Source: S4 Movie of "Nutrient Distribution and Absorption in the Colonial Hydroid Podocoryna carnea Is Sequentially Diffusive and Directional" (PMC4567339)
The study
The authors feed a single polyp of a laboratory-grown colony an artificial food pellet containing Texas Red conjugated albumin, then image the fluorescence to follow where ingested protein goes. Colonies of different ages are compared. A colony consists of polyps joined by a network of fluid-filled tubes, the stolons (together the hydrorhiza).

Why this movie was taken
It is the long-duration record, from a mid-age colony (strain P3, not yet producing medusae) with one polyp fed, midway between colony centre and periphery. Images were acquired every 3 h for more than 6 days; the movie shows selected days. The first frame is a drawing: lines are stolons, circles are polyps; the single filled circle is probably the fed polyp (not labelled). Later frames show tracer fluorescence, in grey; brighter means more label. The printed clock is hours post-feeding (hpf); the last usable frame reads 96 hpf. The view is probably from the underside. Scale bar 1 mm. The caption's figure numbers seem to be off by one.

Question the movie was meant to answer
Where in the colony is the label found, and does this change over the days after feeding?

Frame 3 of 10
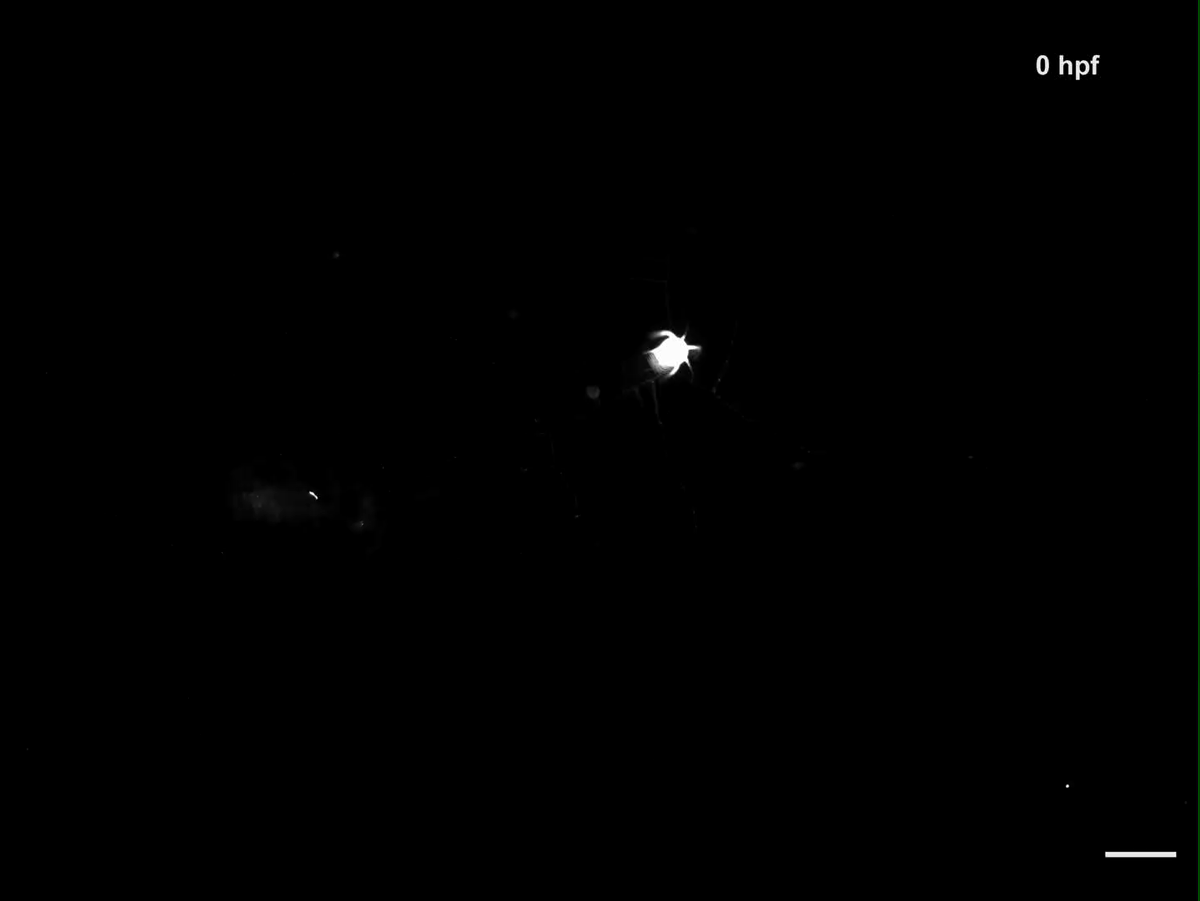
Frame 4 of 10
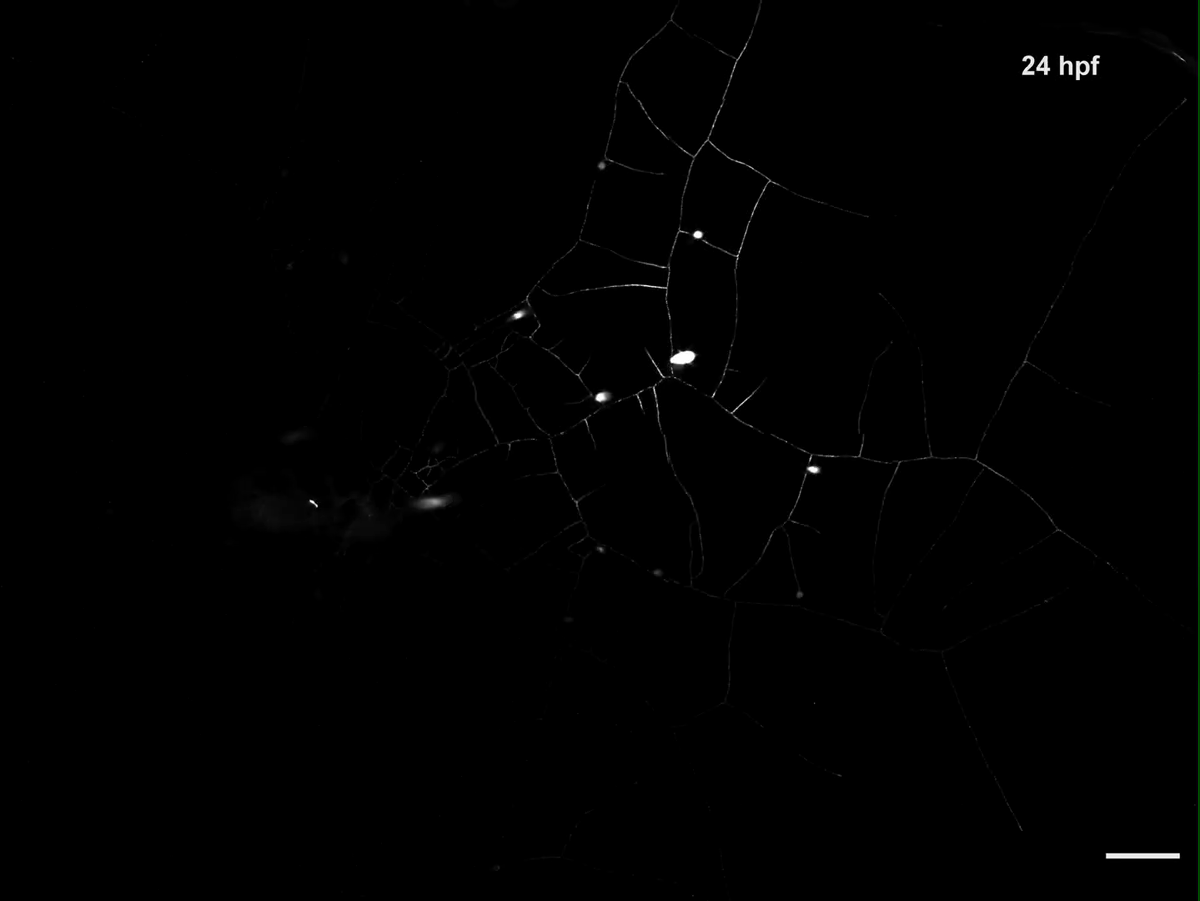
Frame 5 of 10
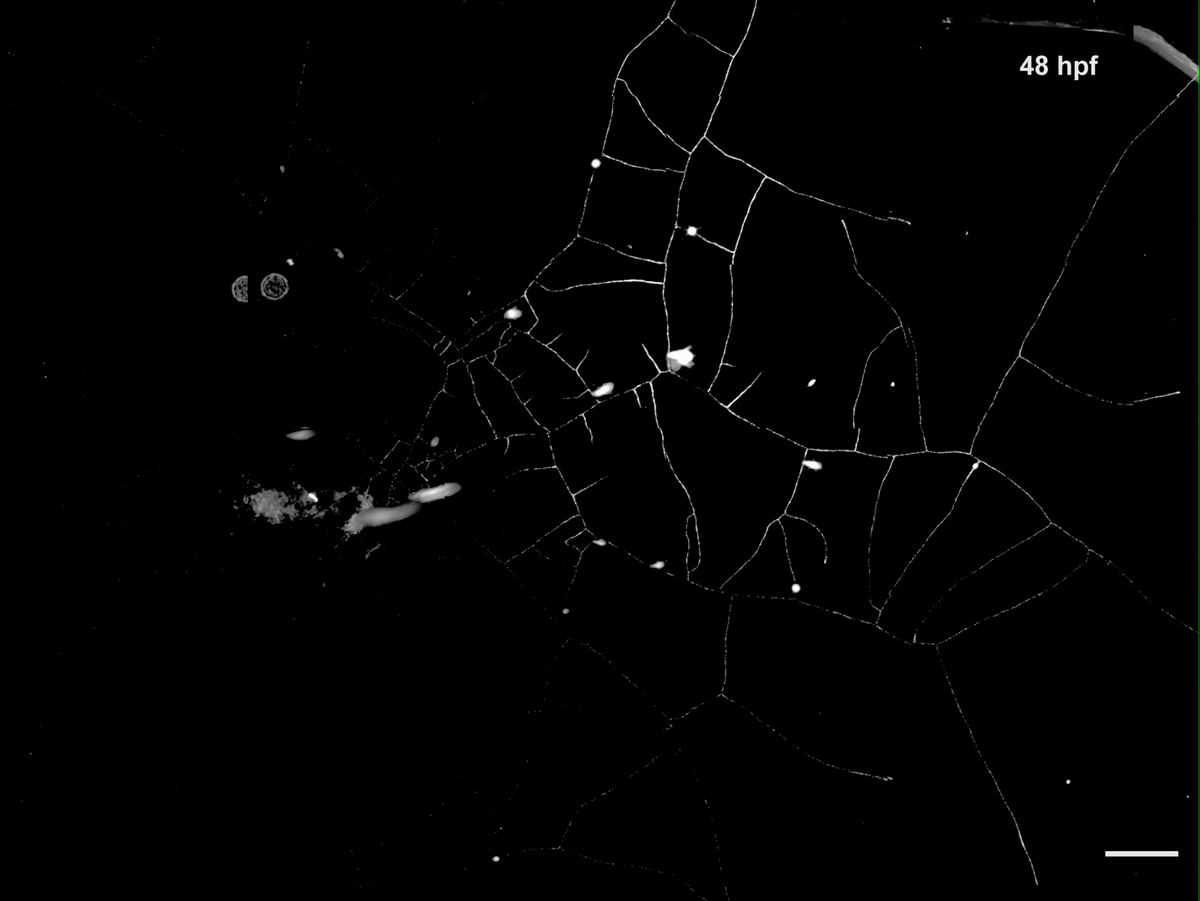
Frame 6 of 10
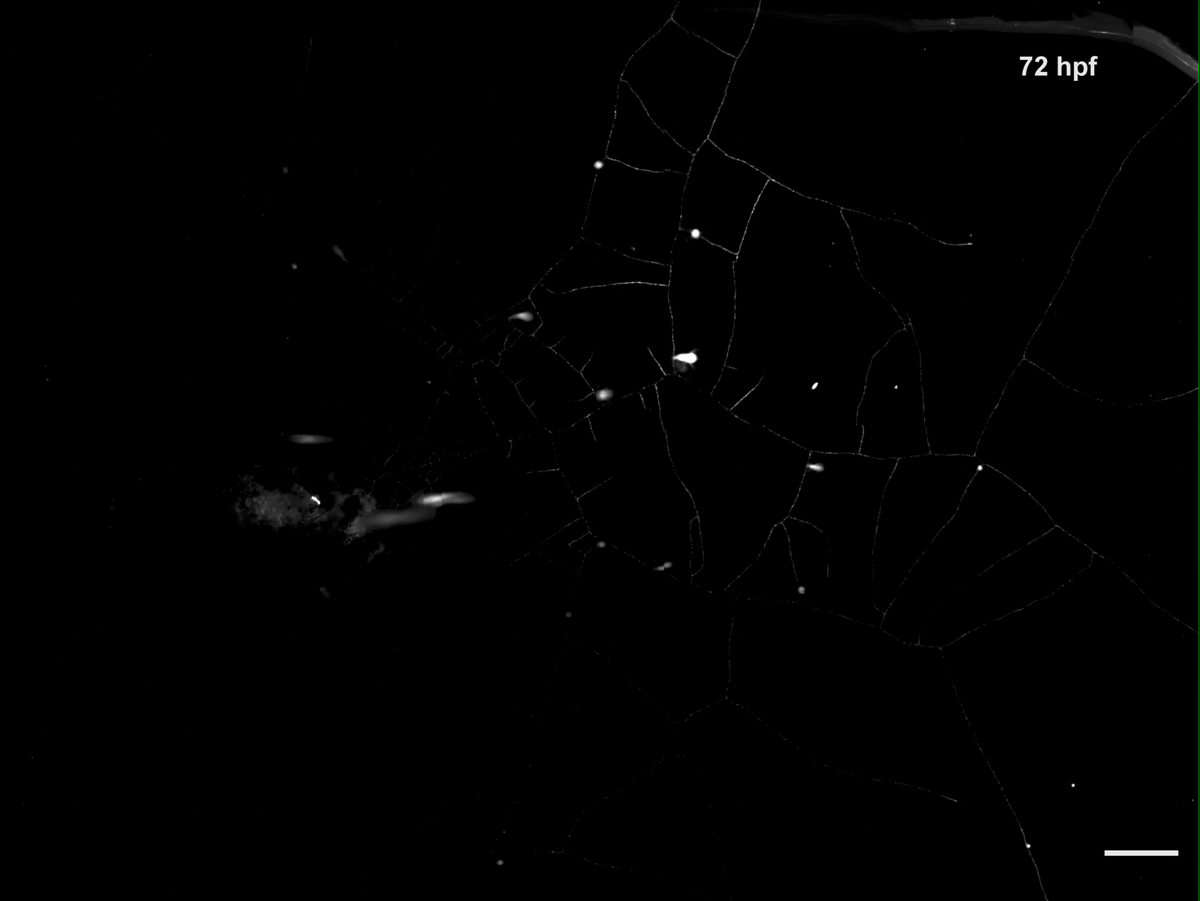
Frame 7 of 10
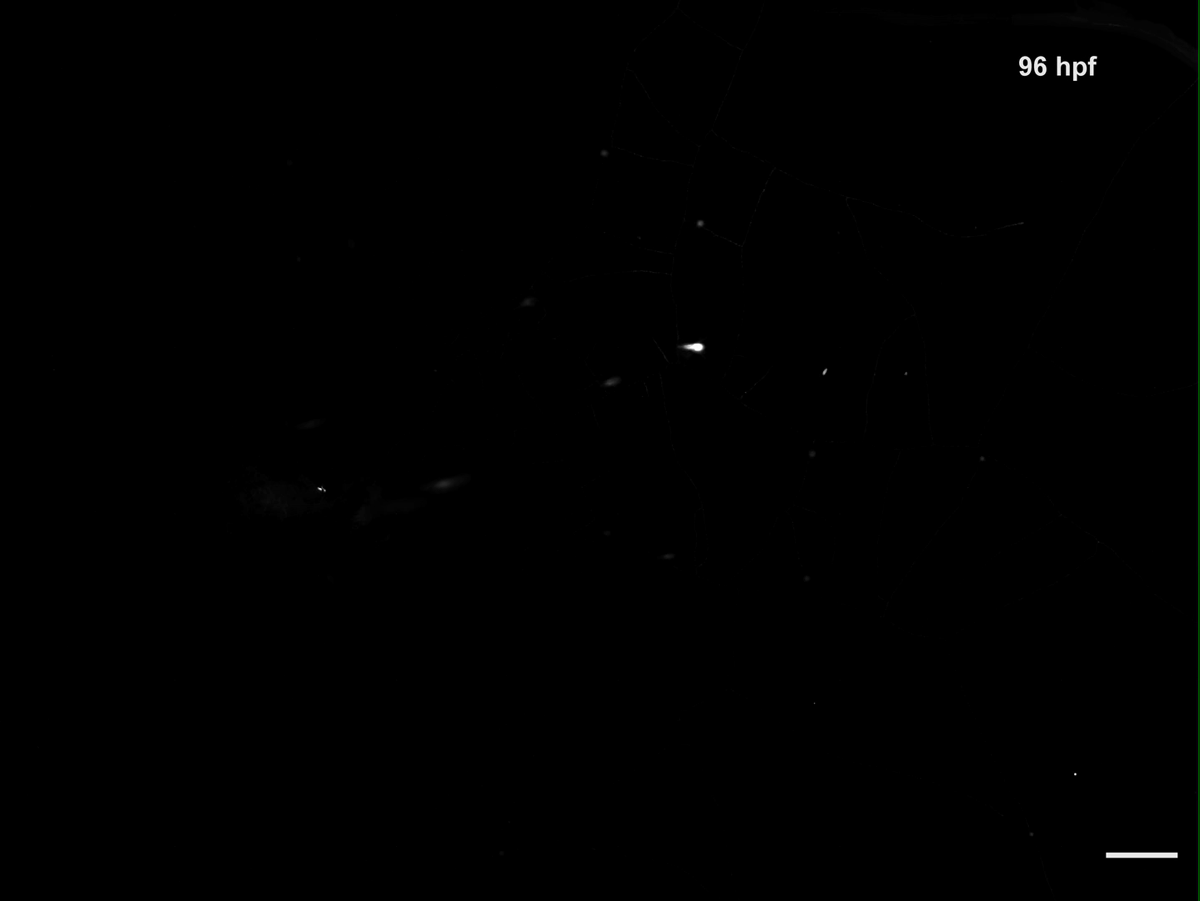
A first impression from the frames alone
A label-rich zone travels with growing stolon tips instead of staying where the meal arrived. Frames: from 24 to 72 hpf the upper runner ends progressively farther out, by about 0.9 mm between 48 and 72 hpf. According to the notes, its last few tenths of a millimetre is several times brighter than the stolon behind it, and by 96 hpf the earlier bright stretch has faded into the stolon. Stolon label otherwise falls with distance from the fed polyp. Established: tips of hydroid stolons extend at the colony edge and fluid oscillates in the lumen. Inference: the tip is either a preferential sink that keeps capturing label, or a group of labelled cells carried forward. A third option is a passive dead-end trap that moves with the closed end. Each gives a different picture of how distant growth is fed.

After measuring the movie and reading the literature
Food label rides forward with growing stolon tips
In one hydroid colony fed at a single polyp, three of four measured growing runners had an end brighter with food label than the tube behind it, as the authors already report; in the close-up movie the label also drifts toward the growing end, so some of that brightness is probably carried forward in moving tissue, though fresh delivery was not ruled out.

A colony of Podocoryna grows outward by runners, and the question is how far ends are fed after one polyp eats. The reader's bright, travelling cap is real. On the upper runner it is absent at 24 h, about twice as bright as the stretch just behind at 48 h, and five to six times brighter than the stolon 1-1.5 mm behind at 72 and 96 h, while the end advances 0.8-0.9 mm in the middle day. It is present in 3 of 4 growing runners measured and in 0 of 2 static stubs by the fed polyp; the fourth runner is brighter behind the tip than at it. The close-up of the same runner shows it in 15 of 15 frames, moving at 32 um/h, with each spot fading after the tip has passed. All this is one colony.

The authors already have it. The abstract, Results, Fig 9C, Fig 10 and the S5 caption describe and plot it on this runner. They conclude that growing tips continue to receive label, helped by tip-driven flow and soft tip walls.

The reader's three mechanisms could not be separated by experiment here. The movie gives a partial lead. Grainy label behind the tip slides toward it: about 30 um/h close behind, 15-17 near a millimetre, 8 at nearly two. Such drift occurs in 2 of 2 stolons with a growing end and 0 of 4 without, and debris shows no net trend. Once the tip has joined a neighbour, label stays beside the junction, which speaks against trapped fluid.

Other measurements go the other way. Tip label stayed level while two non-growing stolons dimmed by 8% and 39%, and two of three label counts ahead of moving points rose. Resupply, or slower digestion at the tip, would do that. The counts are weak: the points probably lagged behind the tissue, and brightness jumps at 111 h. They neither show nor exclude continuing delivery.

My reading, about 55%, is that the tip tissue was loaded one to three days after feeding and then mostly carried forward; continuing delivery, about 38%, remains a serious rival and both may act. What is seen is the drift of label; that it lies in cells, and why it moves, is inferred.

Cell movement in hydroid growth is long accepted and is discussed in this paper and in PMC4659590; older work I could not open may already describe it in stolons. What remains is a measurement and a caution: late brightness at tips does not alone prove late delivery. The raw images, which the paper says are in Dryad, would allow a proper budget.

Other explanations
1. Continuing preferential delivery and uptake at active tips (authors' view), 38% as the main cause at 87-129 hpf. For: tips are unenriched at 24 hpf and enriched later, so label must first arrive; Fig 8 shows late uptake in reconnected stolons; collapsible tips may aid uptake (Fig 17); my budget shows steady or rising tip label while two control stolons fell 8% and 39%. Against: label texture behind the tip moves with the advancing end, so delivery is not required to explain its travel. Both may act together.
2. Passive dead-end trap of fluid label, under 5%. Against: label stays beside the fusion site in frames 9-10 after the end joined its neighbour; short blind stubs are dim at the end. Not tested with an inert tracer.
3. Thickness, focus or autofluorescence, under 5%. Against: no enrichment in the same runner at 24 hpf, 0 of 2 static stubs, and Fig 9C's non-growing tip is not brighter than its stolon. No volume dye or unfed control.
4. Display clipping: enlarges late S4 ratios but does not create the effect; the authors' Fig 9C shows about 18 versus 8.

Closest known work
PMC4567339 (source paper, opened): same colony, runner and tip enrichment, already plotted; differs in reading it as continuing delivery. It cites Bumann and Buss, and Rees et al., for weak distal or tip signal after feeding (not opened).
PMC4659590 (opened): same species; tip epidermal cell movement over minutes and the statement that tip elongation requires cell movement along the mesoglea; no food label, no drift over days. It cites Wyttenbach 1968 and 1974, Hale 1964 and Beloussov 1972 on cell movements in hydroid growth; not opened, and they may already describe graded tissue movement in stolons.
Left as new, at most: the measured drift of fed label behind a growing tip, and the caution it raises about reading late tip brightness as late delivery.

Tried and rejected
Main-movie kymograph: frames 24 h apart and clipped, so S5 was used. My first 24 hpf endpoint was a speck beyond the true end; corrected in a check. Lag windows at 500 and 3000 um (330 and -200 um per 6 h) in a check were low-correlation picks out of line with their neighbours and are not used; the bin 1.95-2.4 mm behind the tip in a check has an interval of 0-57 um/h and is as well fitted by no drift (0.60 vs 0.58). Label budget: withdrawn as evidence for 'no net gain' because points nearer the tip showed gains, controls fell, and the speed map was not tied to the moving tip. Budget after 120 hpf discarded because the sampled path stops short of the fusion site. At 111 hpf both control stolons jump (193 to 332 and 245... 222 to 356) while the tip rises only about 10% (338 to 371), a change of exposure, display or tile that prevents correcting the budget. Mosaic seams are visible at 87-93 hpf.

